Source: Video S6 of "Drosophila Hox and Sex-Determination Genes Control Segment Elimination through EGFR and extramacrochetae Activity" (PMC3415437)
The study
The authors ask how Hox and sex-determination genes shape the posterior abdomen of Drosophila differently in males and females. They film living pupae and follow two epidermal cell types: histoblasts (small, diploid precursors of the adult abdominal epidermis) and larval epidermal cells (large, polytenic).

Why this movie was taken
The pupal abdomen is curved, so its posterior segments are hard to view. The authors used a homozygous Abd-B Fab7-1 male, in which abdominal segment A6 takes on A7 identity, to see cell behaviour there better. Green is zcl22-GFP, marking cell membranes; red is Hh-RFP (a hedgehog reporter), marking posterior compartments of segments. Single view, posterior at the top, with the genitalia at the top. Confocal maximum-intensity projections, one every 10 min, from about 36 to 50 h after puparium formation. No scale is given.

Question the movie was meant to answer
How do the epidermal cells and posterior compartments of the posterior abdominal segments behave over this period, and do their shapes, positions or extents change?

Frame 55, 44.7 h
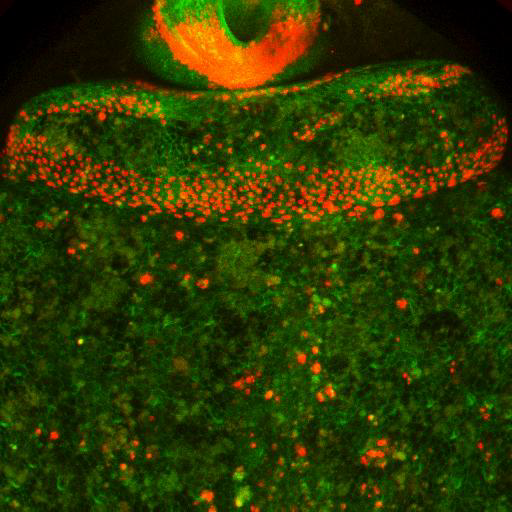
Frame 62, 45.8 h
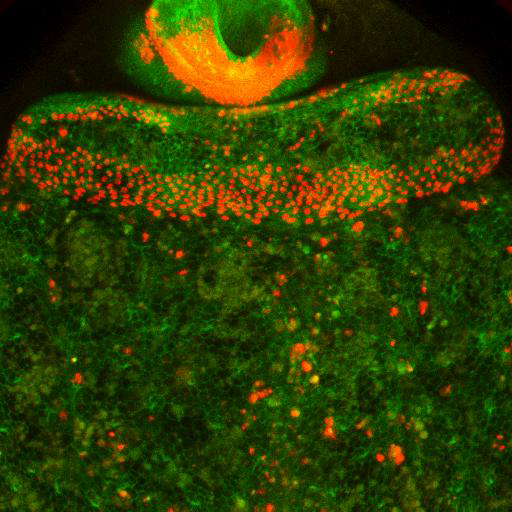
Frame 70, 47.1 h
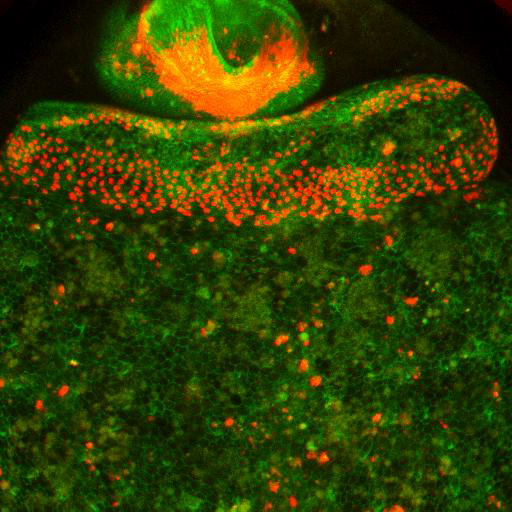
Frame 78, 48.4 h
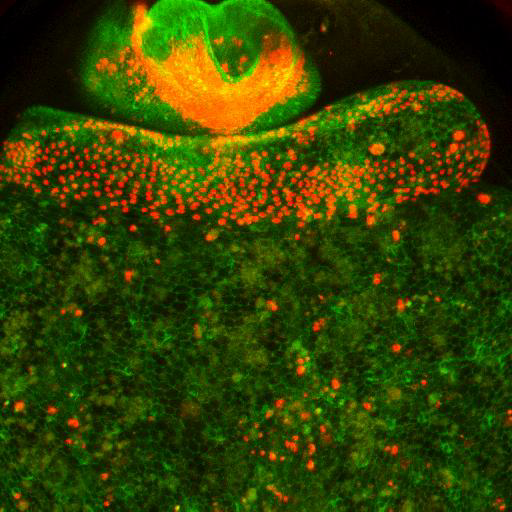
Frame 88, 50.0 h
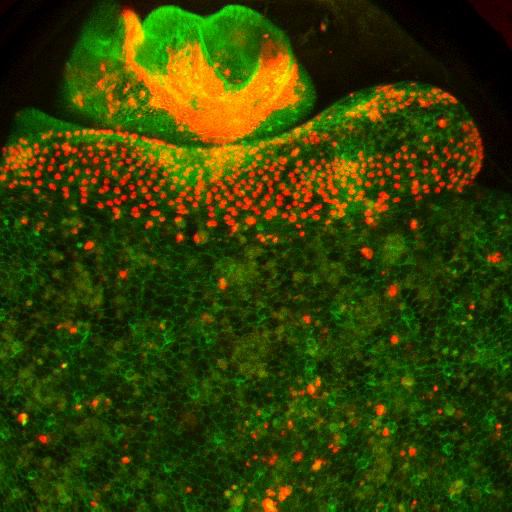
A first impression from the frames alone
The posterior compartment expands into the space its eliminated neighbour leaves, without obvious cell addition. Frames: after about 44 h the arc's anterior edge stays almost level. Its posterior edge moves toward the genitalia until the flank bands are clearly wider, and the Hh-RFP nuclei space out on the flanks but stay crowded at the midline. zcl22-GFP also looks sparse between the spread nuclei. Inference: surviving posterior cells flatten or are stretched as Hh-negative tissue disappears, so segment loss and neighbour expansion may be mechanically coupled. Recruitment of Hh-negative cells and changing tilt could each contribute.

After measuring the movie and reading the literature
Surviving flank nuclei spread as neighbouring segment vanishes
In one mutant male fly pupa, the surviving band of cells next to a disappearing segment thins out on both flanks, its nuclei moving farther apart in both directions in the image, but true cell area was not measured and the other movies give no support for the idea that losing the segment causes it.

The decisive test, depth-corrected apical area of lineage-marked cells, could not be run: the file is a projection, the membrane channel is unreadable in the band, and only 21 nuclear tracks span the period. What follows concerns two flanks of one animal.

In this Fab7-1 male, A6 and A7 are lost and, by the legend, A5p comes to lie beside the genitalia. Between frames 50 and 88 its Hh-RFP band thins out on 2 of 2 flanks. On the left, width rises from 37 to 63 px and area by 71%, against 52 to 58 nuclei. Area per nucleus rises 56% there and 98% on the right, where only 10-15 interior nuclei could be used. The midline gains 11% per nucleus and widens with more counted nuclei.

Curvature is the obvious artefact. One change of tilt should lengthen one axis, yet both principal spacings grow on both flanks. Left anisotropy is unchanged; the right relaxes from 0.73 to 0.82, so tilt may contribute there.

Cell addition is less clear. Left nuclei stay near constant in a forward-flow patch (59 to 62, area +37%). Against this, the right patch gains nuclei (30 to 43), the backward left trace grows only 15% and starts partly in Hh-negative tissue, and a track-based left patch grows 5% while losing nuclei. I saw no dim nuclei brightening in the left gap. Recruitment, which the authors cite for A7a, may contribute, although alone it would not lower density.

Cause is untested, and the comparisons do not favour it. A7 is lost in S3 and S12, yet A6p flank widths fall at 3 of 3 and 4 of 4 columns. In S13 A7 stays, yet A6p is clearly wider at 1 of 4 columns, and A5p in S3 widens at 1 of 6. In membrane movie S5, two bands of A6 cells away from the margin enlarge modestly, while the margin and farthest bands do not. Viewing angle limits all of these.

The paper describes A5p moving posteriorly and studies the lost cells; I found no measurement of the survivor, but Figure S1G-H' on Fab7-1 cell size was not opened. Wild-type histoblasts stop dividing by about 28 h. Eight searches found no report of this spreading. Neighbours spreading around extruded tissue is a familiar kind of event, so I score a new case of a known kind.

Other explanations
1) Tilt or curvature. For: curved rim, outline contracts on the right, right anisotropy relaxes 0.73 to 0.82; in S3 A5p widens at 1 of 6 columns (37 to 60 px, frames 36-70), where tissue comes into view. Against: one change of tilt stretches one axis, but both grow; left anisotropy 0.84 to 0.85. Main cause 0.15; contributor on the right 0.5.
2) Recruitment of Hh-negative cells (the source cites de novo en in A7a cells). For: +12% left, midline 55 to 66, right flow patch +43%, left back-trace starting in the dark gap. Against: by eye no dim nuclei brighten in the left gap in consecutive frames (right gap not followed frame by frame); recruitment alone would not lower density. Turnover cannot be excluded. Main cause 0.12; contributor 0.5.
3) General maturation, unrelated to elimination (a cause of spreading, not an alternative to it). For: in S5, A6 cells away from the margin go 142 to 166 and 172 to 205 px2 (frames 45 to 96), but the margin band falls 160 to 140 and the farthest is about unchanged (185 to 181) (rough watershed); in S13 with A7 kept, A6p width goes 23 to 36, 25 to 26, 22 to 21, 22 to 24 px (frames 10 to 60), a clear rise at 1 of 4 columns. Against: midline A5p barely spreads; A5a in the main movie shows no trend, but its segmentation is too poor to count. As the reason for the spreading: 0.35.
4) Cells sliding in from the side, or hemocytes counted: 0.08 as main cause.

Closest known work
Nearest opened: PMC3415437 (source; passages, Figures 2 and 4). Same movie: A5p moves to the genitalia, A6/A7 cells constrict and extrude. Left as new: the fall in nuclear density on both A5p flanks, in both image axes, with a packed midline, in one animal.
PMC8967408 (passages opened): wild-type histoblast growth is mainly division with a modest area contribution; arrest about 24-28 h. Earlier stage, no segment loss.
PMC7729853 (passages opened): Toll-1 and the abdominal A/P boundary at 21-24 h; not spreading.
Not opened, abstract openings only: PMC3314956 (larval-cell migration in abdominal closure), PMC4682055 (genitalia rotation), PMC8860846 (extrusion and tissue mechanics review).
Not found in searches, known only through the source: its reference 15, in which A7a cells gain en and join A6p.

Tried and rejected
Whole-frame nuclear counts: contaminated by genitalia and hemocytes. Full-window tracking: 21 tracks; advected outline lags the visible band. Flow patches leak at edges and disagree between forward and backward runs, so none is decisive. zcl22-GFP cell area in the band: unreadable. A5a watershed: poor outlines, not used as evidence of no change. Edge-intensity profile for brightening recruits: ambiguous because the upper band intrudes. Automatic band widths jump to the genitalia at midline columns of S12 and S13 and at one S3 column in frame 76; those were ignored. Dropped: 'left flank first' and 'without cell addition' as a general statement.

